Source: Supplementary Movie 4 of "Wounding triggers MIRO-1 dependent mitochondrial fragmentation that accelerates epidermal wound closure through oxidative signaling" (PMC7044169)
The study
The authors wound the skin (epidermis) of living adult C. elegans with a laser or a microinjection needle, film the response, and test what mitochondrial shape and its regulators have to do with wound repair.

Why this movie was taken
It compares epidermal F-actin after wounding in two genotypes, side by side: wild type (left, WT) and the mutant fzo-1(tm1133) (right), which lacks an outer-membrane protein needed for mitochondrial fusion. Both carry GFP::moesin, made in the adult epidermis (col-19 promoter), which labels F-actin; it is shown in grey, brighter where there is more signal. Mitochondria are not labelled in this movie. The printed clock runs from 09:00 to 54:00 (min:s) over 46 frames, so about 1 min per frame; it probably counts from wounding, but this is not stated. Which wounding method was used for this movie is not stated either. Scale bar 10 µm.

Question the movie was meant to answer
How does F-actin around an epidermal wound change over time, and is the course of wound closure the same or different in wild type and fzo-1 mutants?

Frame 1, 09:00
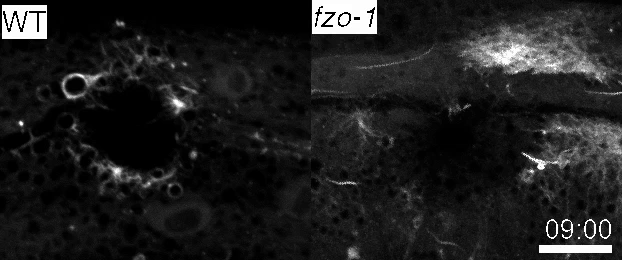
The main skin of adult C. elegans is hyp7, a large syncytium: one thin sheet of shared cytoplasm with many nuclei, lying under the cuticle. A wound here is a hole in a single continuous cell, so no neighbours can crawl or divide to fill it. Earlier work in this epidermis shows that damage raises Ca2+, which promotes Cdc42- and Arp2/3-dependent actin polymerization at the wound margin, and the resulting actin ring closes inward (reviewed in PMC7855202). GFP::moesin binds F-actin and reports that assembly. Losing FZO-1 blocks outer-membrane fusion and should leave mitochondria fragmented, so the comparison asks whether mitochondrial shape alters the repair.

At 9 min, wild-type epidermis has already recruited F-actin around an actin-poor area roughly 13-14 µm across. The border is still patchy, with dense clumps and fine filaments rather than a smooth ring, and actin also coats round vesicle-like compartments nearby, perhaps endocytic or damaged membrane.

In fzo-1, a dark, diffuse zone probably marks the wound, but only scattered filaments and tufts border it closely. The strongest F-actin lies farther out, in one meshwork across a dark longitudinal band and a second along one flank; either may be pre-existing cortex. Differences in wound size or focal depth could contribute, so this frame alone cannot show whether the mutant responds more slowly or faster.

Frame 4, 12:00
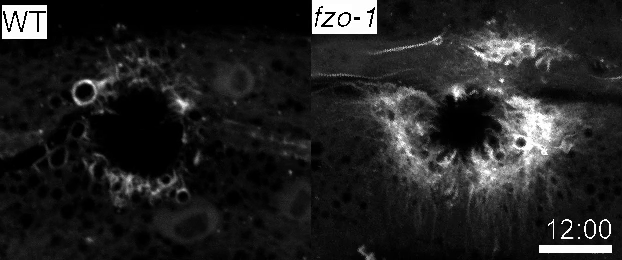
The fzo-1 epidermis assembles its wound actin in about three minutes and draws its margin inward as it does so, while wild type barely changes. Mutant F-actin appears first as arcs flanking the wound at 10 min, around an actin-poor zone about 14-16 µm across. It then thickens into a broad, nearly continuous collar, with finger-like projections reaching into a centre only about 9-10 µm across at 12 min. Wild type keeps its patchy border around a gap of roughly 13-14 µm.

The mutant's meshwork across the dark band fades at its outer parts as actin builds nearer the wound, and the flank meshwork merges into the collar, so both were probably part of the wound response. Either cortical actin flows inward, or filaments disassemble outside and polymerize closer in. In other work, laser wounds here recruit actin as an inward wave while older filaments stay put (PMC7043892). Streaks trailing from the collar would fit flow or tension. One round compartment gains an actin coat as the collar engulfs it.

So losing FZO-1 does not block actin recruitment. Fragmented mitochondria might even promote it, perhaps through ROS, which other work links to closure via RHO-1 inhibition (PMC9712903), but wound size and a focus shift could contribute.

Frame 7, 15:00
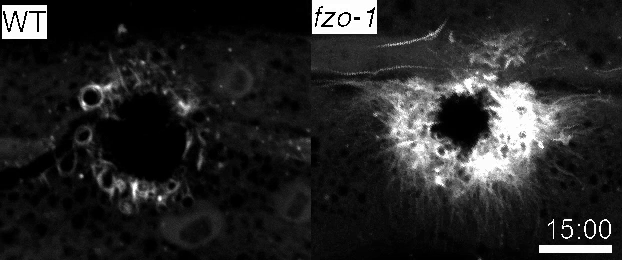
The fzo-1 epidermis keeps adding F-actin faster than it closes the hole. Its collar thickens each minute, most strongly on one flank and along the margin opposite the distant meshwork, until the signal saturates, more than doubling its bright area, while the gap narrows from about 9-10 to 8 µm and loses about a third of its area. New actin fills in between the fingers, so the margin advances as a broad network rather than a thin cable. That suits the Arp2/3-driven polymerization known from this tissue, where non-muscle myosin actually opposes closure.

The mutant's distant meshwork keeps fading into sparse branches as long filaments radiate outward from the collar, consistent with inward flow or with turnover, which these frames cannot separate.

Wild type stays near 13 µm across, but its border actin reorganizes: more of the round compartments beside the wound now carry actin coats, perhaps membrane being trafficked for repair.

The mutant therefore shows the stronger actin gain here, though one animal each and possibly different wound sizes limit the comparison.

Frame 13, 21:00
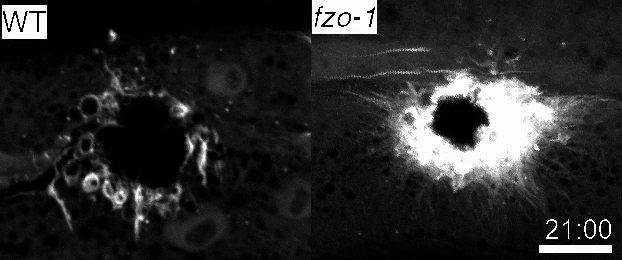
The fzo-1 epidermis now compacts its actin collar and closes the hole slowly. The faint outer border draws in by several micrometres across the body axis and many radial filaments shorten, while the collar brightens and fills between compartments, so its saturated core about doubles. The gap narrows from about 8.4 to 7 µm, losing about a quarter of its area. Inward flow, or outer disassembly with new polymerization nearer the wound, would explain this, and saturation now hides how much actin is still being added. The inner margin loses its fingers and becomes smoother, probably as branched actin fills the spaces between them.

The distant meshwork has almost gone. A thin actin line beside the wound, perhaps a cell border such as the seam edge, bends toward the collar at 16-18 min, then straightens by 21 min, suggesting a transient pull.

Wild type still has no complete ring and stays near 13 µm. From 18-19 min it instead builds thick bundles, some pointing away from the hole, and one round compartment gains a heavier actin coat. Thus the mutant leads clearly in actin accumulation and modestly in closure over these minutes.

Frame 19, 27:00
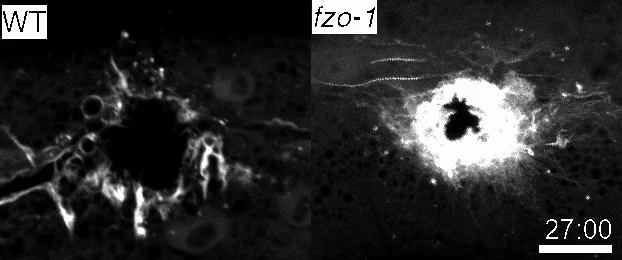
The fzo-1 epidermis now turns its actin build-up into real closure. Its gap barely changes until 22 min, shrinks quickly from 23 to 25 min, then slows, leaving an irregular opening about 5-6 µm across with less than half its 21-min area. The margin loses its smooth outline: tongues of F-actin push in from opposite flanks, and fainter actin fills the notches between them before reaching full brightness. Uneven advance through new filaments suits local, probably Arp2/3-driven polymerization better than uniform purse-string tightening.

The collar's outer edge meanwhile retreats and one outer patch dims, so filaments are being lost or drawn inward there.

Wild-type epidermis remains open at about 13 µm, with no measurable loss of area. Its actin thickens into bundles and along both sides of a dark cleft running away from the wound, perhaps a fold or tear, though a focus shift could contribute. Some actin-coated compartments near the margin lose their ring shape and merge into clumps. The mutant's lead in closure is now large, although its gap was already smaller.

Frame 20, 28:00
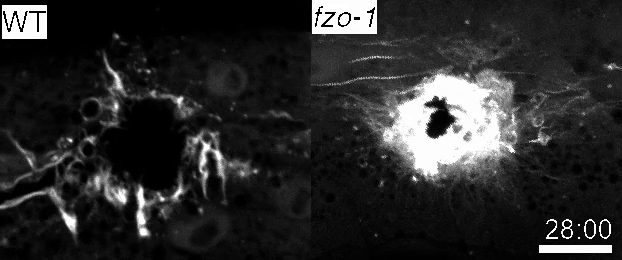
The fzo-1 epidermis keeps closing by filling in the irregular edges of its wound. The side lobe that opened off the gap at 27 min is now cut off by F-actin and survives only as a dim pocket inside the collar, while a thin bridge nearly separates the upper lobe. The main opening narrows from about 4.7 to 4 µm across. Filling notches one by one again suits local actin assembly, probably Arp2/3-driven, better than even ring contraction. Other dim pockets on the same flank could be engulfed compartments or trapped wound remnants.

The collar thins along that flank's outer side, continuing the outer loss or inward drawing of filaments. The whole mutant animal shifted about 3 µm, so the collar's displacement is not closure, and a small focus change could contribute to the dimming and the pockets.

Wild-type epidermis is essentially unchanged, still open at about 13 µm with separate bundles and no complete ring.

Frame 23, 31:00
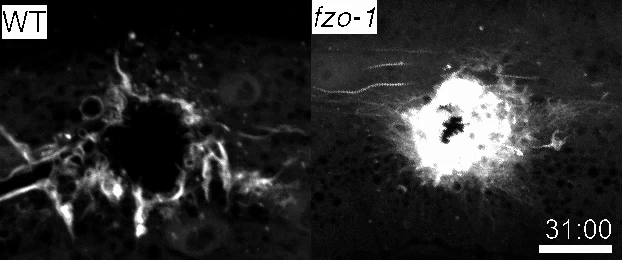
The fzo-1 epidermis closes most of what remained of its wound, and it does so asymmetrically. By 29 min one flank of actin pushes in, turning the roughly 4 µm opening into a slanted slit about 2 µm wide. By 30 min an actin bridge cuts off the upper lobe, which dims as F-actin fills it. Between 30 and 31 min the remaining irregular hole barely changes, with roughly a third to a half of the 28-min open area left. Short actin prongs break up its margin, again favouring local polymerization over even tightening.

The collar's dim outer patch breaks up into a looser mesh of filaments, probably by turnover or inward flow. Several small actin-poor pockets persist inside the collar, so they are more likely enclosed compartments than closing wound remnants.

Wild-type epidermis stays open at about 13 µm. Its upper rim becomes more continuous, and actin strengthens beyond the bundles on one flank by 31 min, though a small focus shift could contribute.

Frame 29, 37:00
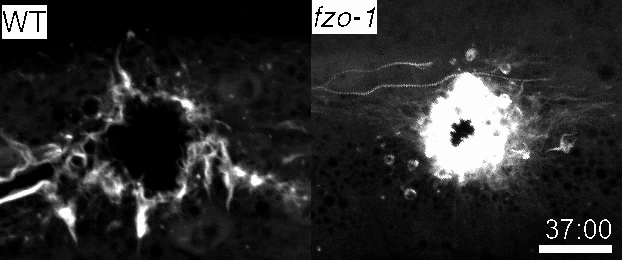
The fzo-1 epidermis stops closing its wound while it keeps remodelling the actin around it. The main opening stays irregular and about 3 µm across, with no loss of area in six minutes. F-actin fills only the already isolated upper lobe, nearly gone by 35 min. Closure is therefore stepwise; the limit could be local actin assembly, or debris or damaged membrane in the centre.

The bright collar compacts from about 16 to 13 µm along the body axis but holds its 15 µm across it, and many of its radial filaments fade, consistent with outer disassembly or inward drawing. From 35 min a serrated actin line, probably a cell border, can be followed past the collar's tip. Actin-coated compartments 1-2 µm wide become prominent around the wound, most clearly by 37 min. They may be membrane being internalized or older compartments gaining coats, though a focus shift could help reveal both.

Wild-type epidermis stays open at about 12.5 µm. Its bundles on one flank loosen and branch from 36 min, without forming a closed ring.

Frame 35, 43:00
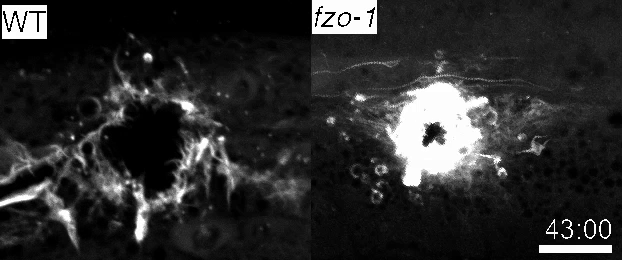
The fzo-1 epidermis keeps reshaping its wound margin without closing it for several minutes. The opening widens by about a fifth in area up to 40 min, when an F-actin tongue entering from one side has turned it into an inverted V that spans about 3 µm. Its area shrinks clearly only at 43 min, when the whole animal jumps more than 4 µm, so a focus change could contribute. Advance in one place with loss elsewhere suits local assembly offset by retraction, or a physical obstacle.

The collar exchanges material with nearby compartments. One knob becomes an actin-coated ring about 2 µm wide at 39-40 min and is gone by 41 min; another persists as a blunt projection. Such rapid coat turnover suggests active membrane trafficking, perhaps endocytosis. Axial filaments reappear on one flank from 39 min, so their earlier fading was not a steady loss.

Wild-type epidermis now makes a modest local advance, its gap narrowing from about 12.5 to 12 µm and losing roughly a tenth of its area. From 39-41 min fine filaments fringe one flank, pointing into the hole and filling the space inside the bundles, as a bright outlying patch fades, perhaps a redistribution of actin toward the margin.

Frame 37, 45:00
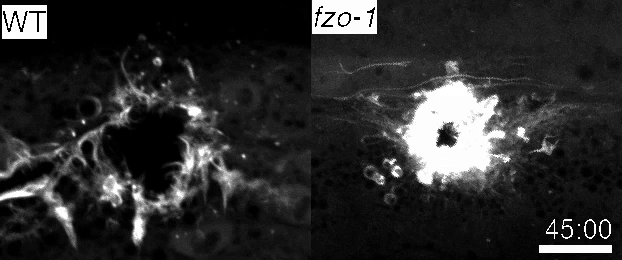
The fzo-1 epidermis still advances and retracts its wound margin without net closure. By 44 min F-actin fills one arm of the inverted V, but by 45 min the intruding tongue has withdrawn and the opening is a compact hole, still about 3 µm across. That reversal supports assembly being offset by retraction and weakens the idea of a fixed obstacle alone, though a 1-2 µm animal shift and possible focus change limit the reading.

The collar's outer edge keeps remodelling: a short actin finger appears on one flank by 44 min and persists, its neighbour broadens into a lobe, and the blunt knob opposite shrinks. A compartment beside the lobe loses its visible coat while more distant ones gain heavier coats, so coat turnover continues. Actin also gathers just beyond the serrated line, perhaps in a neighbouring cell.

Wild-type epidermis stays open at just under 12 µm. Its margin gains an actin-coated ring by 45 min, probably membrane trafficking, as one flank's bundles loosen.

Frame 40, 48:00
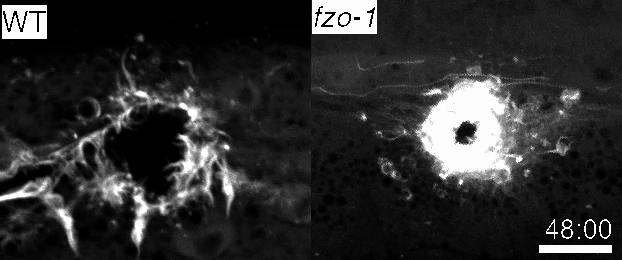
The fzo-1 epidermis trims the outside of its actin collar while the wound stays open at about 3 µm. The flank lobe swells at 46 min, frays into dim strands at 47 min and is nearly gone by 48 min, leaving a rounder collar about 12-13 µm wide. Such quick loss suggests local filament disassembly or drawing-in, and shows that outer remodelling need not move the inner margin. The opening only changes shape, widening by about a third in area to 47 min and then becoming compact again. The animal shifts about 2-3 µm, so focus could contribute.

Coated compartments also turn over: a nearby cluster loses most of its bright coat by 47-48 min. The actin beyond the serrated line opens into a ring at 47 min, so it is probably a coated compartment rather than a simple actin gathering.

Wild-type epidermis narrows a little further, to about 11 µm, losing almost a tenth of its open area. One flank's bundles thicken, and fine filaments arch across a corner of the hole from 47 min, so its advance is local and uneven. Its ring-shaped cluster brightens at 46 min, then loosens.

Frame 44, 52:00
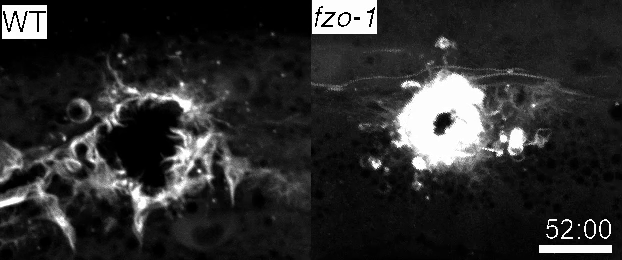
The wild-type epidermis now draws its scattered actin into a more continuous border, without further closure in these four minutes. From 50 min, short fine filaments fringe much of the margin and point into the hole, while the outward-pointing bundles thin and nearby clumps loosen. F-actin is probably being redistributed toward the edge, a late and much weaker version of the mutant's collar. The gap remains about 11 µm across, so the margin's earlier slow advance has paused even as filaments are added. A round compartment beside the margin also gains actin signal.

The fzo-1 epidermis holds its collar near 12-13 µm and its opening near 2.5-3 µm; a small tongue at the margin mostly reshapes the hole, which loses about a sixth of its area. Its compartments change faster: one distal coat swells at 49 min and then fades, while bodies on the same flank brighten sharply at 51-52 min. The brightening starts before the 3-4 µm animal shift at 52 min, so focus alone is unlikely to explain it; renewed coating during membrane trafficking is plausible.

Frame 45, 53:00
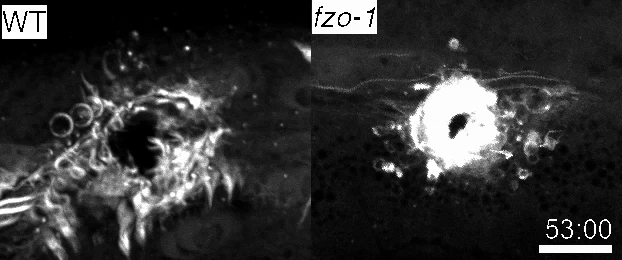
The wild-type epidermis appears to close suddenly, with its gap falling from 10-11 to about 7 µm across as filaments and clumps cover one flank, but I would not read this as repair yet. Nearby structures change together: one round compartment is now seen as two rings, and outlying bundles look doubled or split into parallel lines. The animal probably moved or changed focus during acquisition, superimposing displaced views of the same actin. Some real inward growth from the fringe of filaments is possible, but losing more than half the open area in one minute, after more than 40 minutes of very slow narrowing, needs confirming in the next frame.

The fzo-1 epidermis still keeps its wound open at about 3 µm; the hole only becomes more slanted and tapered at one end. A dim crescent separates a strip of F-actin along one outer flank, perhaps local filament loss, though the animal's roughly 2 µm shift may contribute. The coated body that brightened at 51-52 min dims to a partial ring, consistent with a transient actin coat.

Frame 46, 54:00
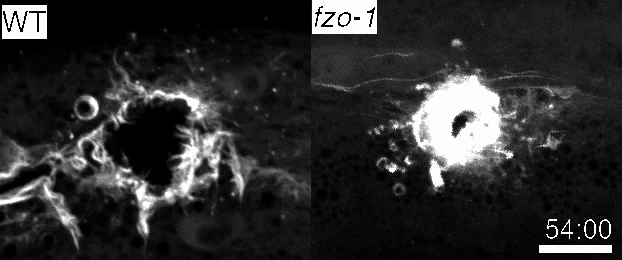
The wild-type epidermis is still open: its gap is back to about 10-11 µm and the doubled compartment is a single ring again, so the apparent closure at 53 min was motion superimposing displaced views. F-actin now borders most of the hole, with a comb of filaments 1-2 µm long pointing inward from one flank. The margin is probably assembling actin, but it has gained no area since 52 min.

The fzo-1 epidermis holds its opening at 2-3 µm. A dimmer actin tongue pushes in from one side and curves the hole into a crescent, the same local reshaping as before. Outside the collar, a short actin body on one flank brightens and lengthens, a coated ring appears nearby, and the opposite compartments dim, so coat turnover continues, although focus may contribute.

Over the movie, fzo-1 draws its margin in quickly to 12 min and again at 22-31 min, then largely stalls, while wild type loses only about a quarter to a third of its open area, mostly after 37 min. Fragmented mitochondria may promote the mutant's lead, but one animal each and an uncertain mutant wound edge at the start cannot prove it.

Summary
The adult epidermis is a syncytium, so it must repair a hole by rebuilding its own cortex; other work in this tissue shows Ca2+, Cdc42 and Arp2/3 driving actin assembly at the margin (PMC7855202). At 09:00 wild type already has patchy F-actin around a roughly 13-14 µm gap. It never forms a compact collar here: its F-actin builds steadily as bundles and coated compartments thicken and a cleft beside the wound gains actin borders. The gap stays near 13 µm to about 31:00, then narrows slowly, mostly at 39-48 min as short filaments fringe one flank, to about 11 µm at 54:00; the apparent closure at 53:00 was motion.

The fzo-1 epidermis starts with little F-actin at its probable wound and bright meshworks some distance away. Arcs at 10:00 surround an actin-poor zone about 14-16 µm across; by 12:00 a collar surrounds a 9-10 µm gap as the meshwork across the dark band fades. The gap shrinks to about 7 µm by 21:00, then quickly and unevenly, mostly at 22-31 min, to about 3 µm. It holds at roughly 6-7.5 µm² to 42:00 and ends near 4 µm², while the margin advances and retracts, probably through assembly balanced by loss or withdrawal of filaments.

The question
The movie answers this partly. The two courses clearly differ: fzo-1 builds a dense, nearly continuous collar by 12:00 and compacts it, whereas wild type keeps a ragged border (compare 21:00 and 37:00). The mutant gap falls from about 9-10 µm at 12:00 to 3 µm by 31:00, while wild type loses only a quarter to a third of its area by 54:00; neither closes fully. Losing FZO-1 therefore does not prevent actin assembly or closure here, and may enhance both. Reviews report faster closure in fzo-1 (PMC7855202) and a need for mitochondrial ROS in it (PMC9712903). Wild type is not always this ragged: in another wild-type movie of this study, a wound only 5-6 µm across gains a nearly complete actin border by about 35 min and narrows to about 2 µm by 80 min. One animal each, uncertain mutant wound edges at 09:00, one printed clock for both animals and saturated collar signal prevent a firm comparison of rates, and unlabelled mitochondria leave the cause untested.

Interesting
The mutant margin stalls near 3 µm from about 31:00 yet keeps reshaping, including a slight widening to 40 min and a tongue that advances and withdraws at 43-45 min. Assembly may balance retraction, or debris may block the centre. I am confident of the stall to 42:00, less so of the small later shrinkage, and unsure of the cause. Unsaturated z-stacks, photobleaching of labelled actin and acute Arp2/3 inhibition would test this.

Round compartments gain and lose actin coats within minutes in the mutant, and coats also change in wild type. This could be endocytosis or membrane repair. Swollen mitochondria are another candidate, but in the wild-type movie with labelled mitochondria one similar coated ring held no mitochondrial marker. I am moderately confident of turnover, since focus contributes. Co-imaging endosome, lysosome and plasma-membrane markers, with dynamin inhibition, would identify them.

Several wild-type bundles point away from the hole and keep nearly the same positions from 37:00 to 54:00, while mutant radial filaments mostly fade. Anchored bundles might hold the margin open, or merely follow folds or a tear. This is speculative. Cutting them by laser and measuring recoil, alongside an attachment-structure marker, would test it.

